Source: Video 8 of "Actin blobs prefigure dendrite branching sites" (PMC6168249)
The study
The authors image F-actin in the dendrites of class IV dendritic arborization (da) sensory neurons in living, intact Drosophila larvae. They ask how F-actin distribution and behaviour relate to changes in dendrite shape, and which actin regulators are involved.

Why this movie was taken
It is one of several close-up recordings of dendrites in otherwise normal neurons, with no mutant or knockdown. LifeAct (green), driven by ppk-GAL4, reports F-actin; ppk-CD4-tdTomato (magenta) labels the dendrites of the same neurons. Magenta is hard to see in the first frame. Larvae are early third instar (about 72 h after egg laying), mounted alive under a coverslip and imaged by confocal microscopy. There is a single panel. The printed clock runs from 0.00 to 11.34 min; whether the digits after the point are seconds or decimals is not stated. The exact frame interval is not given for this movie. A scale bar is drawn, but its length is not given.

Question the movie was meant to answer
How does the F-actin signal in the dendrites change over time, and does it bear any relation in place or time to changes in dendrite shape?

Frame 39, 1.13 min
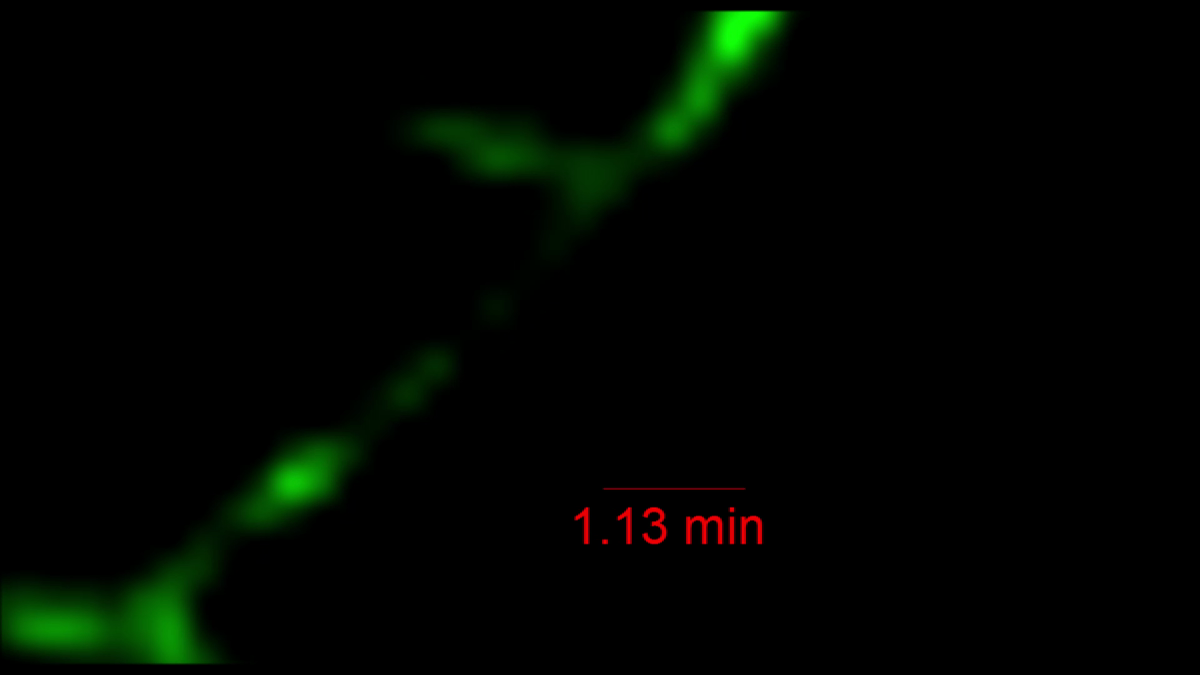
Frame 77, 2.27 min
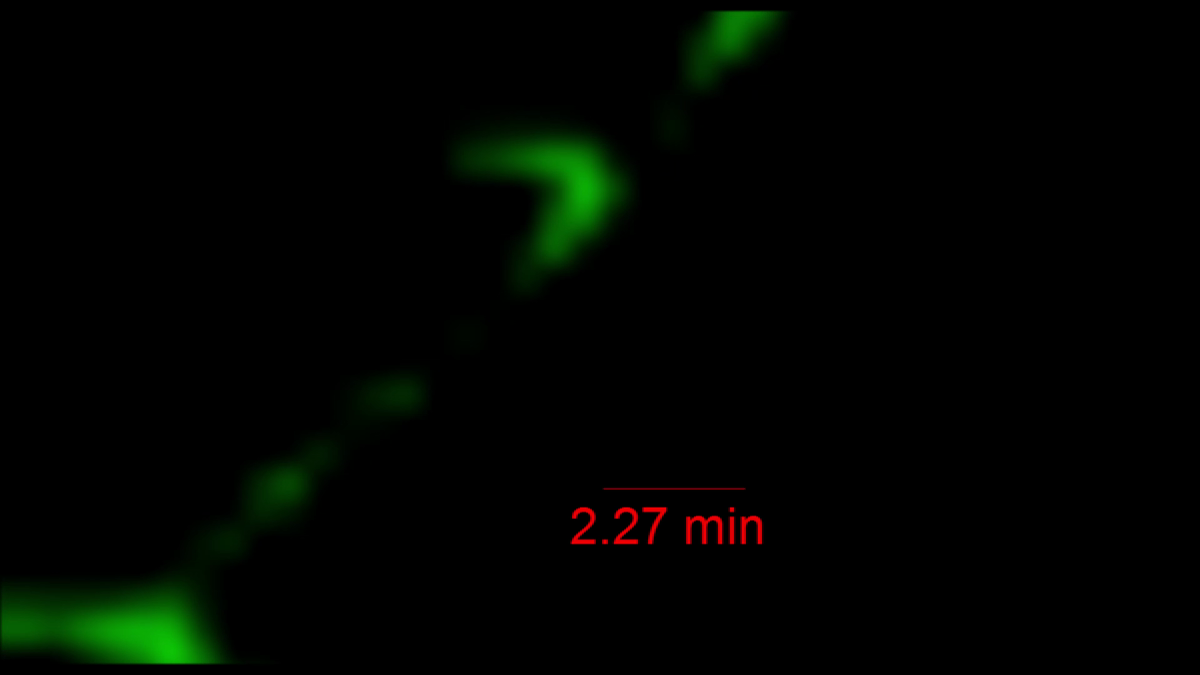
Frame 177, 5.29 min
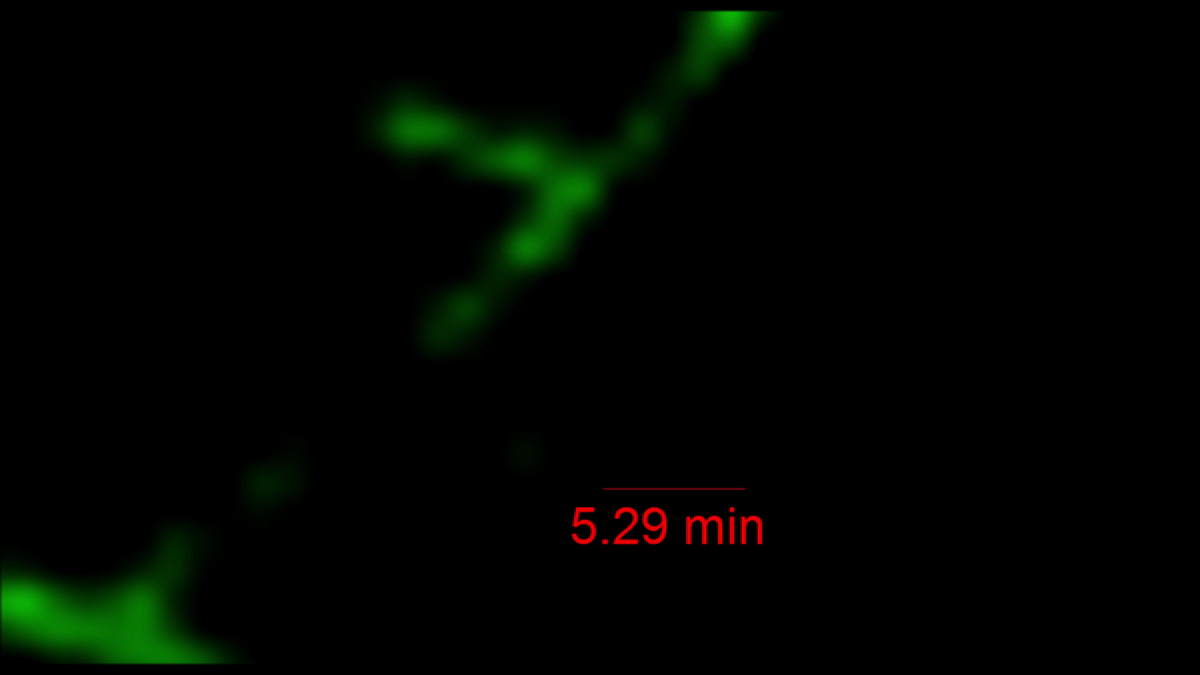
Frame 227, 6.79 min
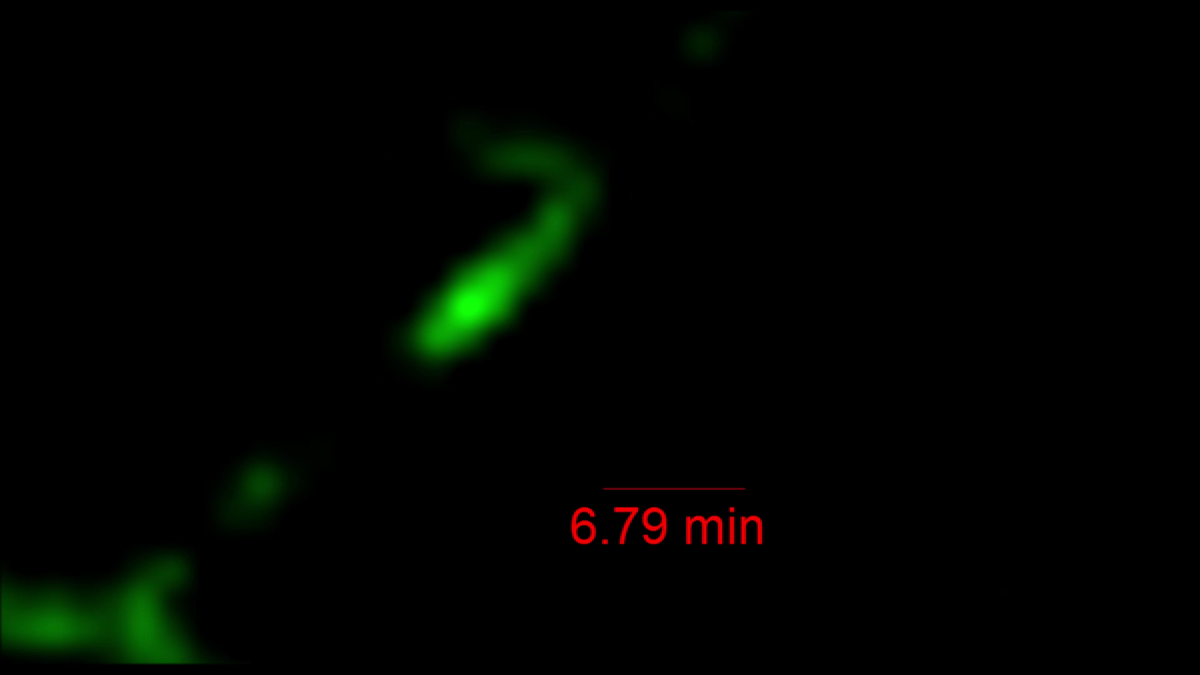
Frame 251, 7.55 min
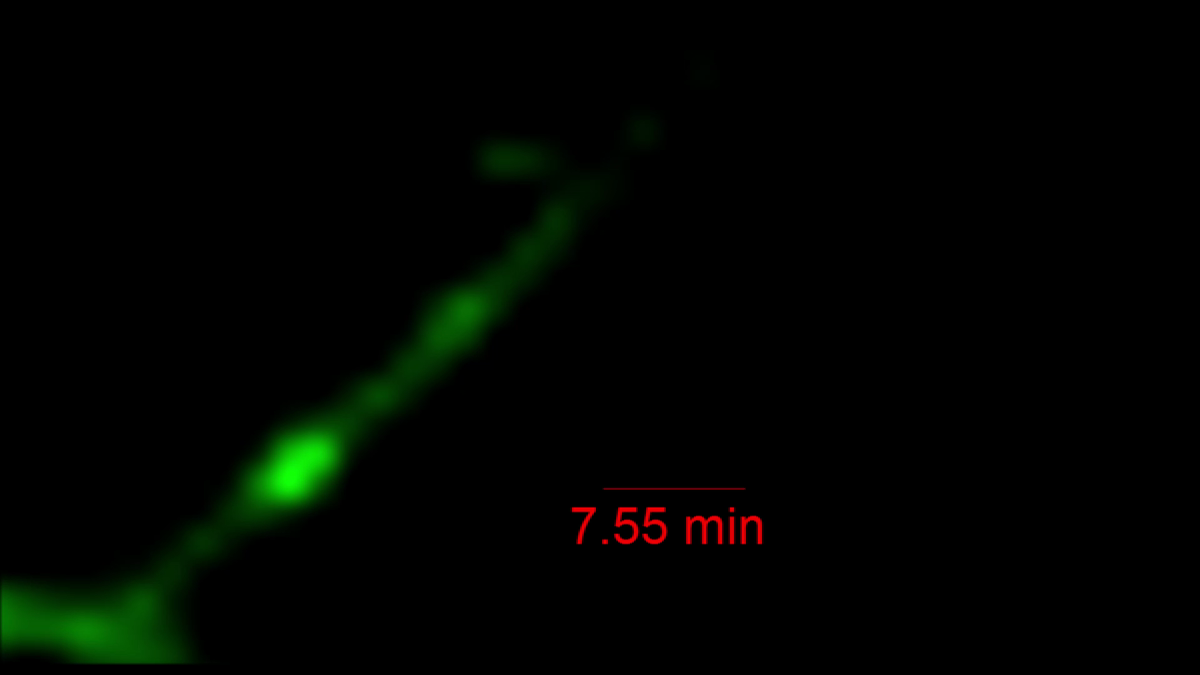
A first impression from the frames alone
The same shaft site lights up with F-actin again and again before it finally branches. Seen: compact F-actin accumulations recur within a small stretch at 0.38-1.13, 2.64, 6.04-6.42, 7.55, 9.06 and 10.58 min, with near-empty intervals (for example 4.52-4.91 min). The new branch then emerges there. CD4-tdTomato shows plain, continuous shaft at this place early on. Inference: the site is probably marked in advance by a lasting nucleator, adhesion, organelle or microtubule feature, and the F-actin flares read out that mark. Branch choice may then be made at least 10 min before outgrowth, with repeated failed attempts. The travelling-pool reading would have to explain why the pool stops at a site that was already active.

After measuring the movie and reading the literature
Actin leaves and revisits a future branch spot
In one fly sensory dendrite, actin collected close to a future branch point, almost vanished for over two minutes, and came back before a branch grew there, but this single event cannot show that the spot was marked in advance.

The tests a pre-marked site needs, a marker imaged with LifeAct and a comparison with random positions across many dendrites, cannot be made with these movies. What follows is one branching event in one dendrite.

A thin dendrite leaves a thick one, carries a side branch that retracts during the movie, and finally buds near its base. The reader saw F-actin flare repeatedly where the bud later forms and proposed a mark at least 10 min ahead.

The movie has 31 real time points, shown twice. A kymograph shows F-actin close to the later bud at 0.38-1.51, 2.65 and 6.05-7.18 min, within about 0.5-0.6 um on an approximate scale. The first two are divided by only a partial dimming. Between 3.40 and 5.67 min the site is nearly dark while its membrane label persists, so this gap is not simple defocus. The membrane looks plain before the bud.

The later "flares" are one pool. At 6.4-7.2 min it moves down the shaft from beside the retracting branch and is near the site at 7.56; LifeAct drops in the outer stretch as it rises in the inner one. It wanders out, returns and creeps to the bud position. The claim is thus two or three early episodes, depending on threshold, plus one stay.

The site is among the more active places away from the side-branch base, but not unique: 14 of 70 positions have three episodes at one threshold, and most match it at a lower one. A shuffle test picked the side-branch base instead. Blobs are long and common, so chance revisits are plausible.

In other movies, 0 of 3 show relighting in place before the blob arrives; Videos 6 and 7 lie at the 33rd percentile beforehand. Yet 2 of 3 show signal reaching the site, leaving and returning before branching, in Video 7 because a blob drifts back and forth. That fits wandering blobs and does not exclude a docking site.

The source paper shows this movie in Fig. 2C: an early blob near the site at 0, 136 and 407 s, then a merger at 452 s. Its panels skip the dark interval. The paper reports that most stalled blobs disperse. The nearest other paper, from 2025, finds Spire and Rab11 already stationed at many future sites, so the idea of a mark is in print. What remains is F-actin leaving a future site and returning, once.

Verdict: early recurrence is real but smaller than claimed. A lasting mark, failed attempts and 10 min of commitment are untested.

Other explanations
Lasting local mark (nucleator, endosome, adhesion, microtubules), about 25%. The needed test, a marker imaged with LifeAct, does not exist in these movies. For: early episodes within about 0.6 um of the bud, return of the pool, leave-and-return in 2 of 3 other movies, and Spire::GFP/Rab11::GFP already at future sites in this neuron class. Against: mean signal before arrival is at the 33rd percentile in Videos 6 and 7; the Video 9 percentile (81) rests on four points; the main-movie site is at only the 63-83rd percentile with the side-branch base included.
Geometric trap near the thick-branch junction, about 7%: the site is roughly 2-3 um from it; not separable here from a molecular mark.
Imaging artefact (focus, drift, bleaching), about 3%. Against: tdTomato persists at the site while LifeAct is dark. The registration check was too coarse to exclude sub-um slip, so positions could be blurred.

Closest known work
PMC12516318 (opened, passages; Hatton et al. 2025, class IV da, L2) is nearest: Spire::GFP at or near every nascent site, already there in the first frame for 70%; Rab11::GFP at or near the site from movie start in 48 of 48; motile puncta joined a stationed one in 12%; LifeAct doubles in the last 60 s. It already supplies the pre-marked-site idea. Left over: F-actin itself leaving a future site for over 2 min and returning, 1 event.
PMC6168249 (opened, source): same movie, merger and stalling; dark interval not described.
PMC8290545 (opened, passages; C. elegans PVD): F-actin swellings 1-2 min before outgrowth, likened to actin blobs; no recurrence in the passages read.
Sturner et al. 2019 (Arp2/3): seen only as a citation, not found by search.

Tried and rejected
Circular-shift test: its maximum fell on the side-branch base (578 px), block version P = 0.055, so it gives no support to the future site. Phase-correlation drift check: too coarse. Episode counts: threshold dependent and from overlapping windows, so not turned into a P value. Computed matching to Fig. 2C: file not in the sandbox. Not run: random-position control for leave-and-return in Videos 6 and 7; blind scoring of many branch sites.

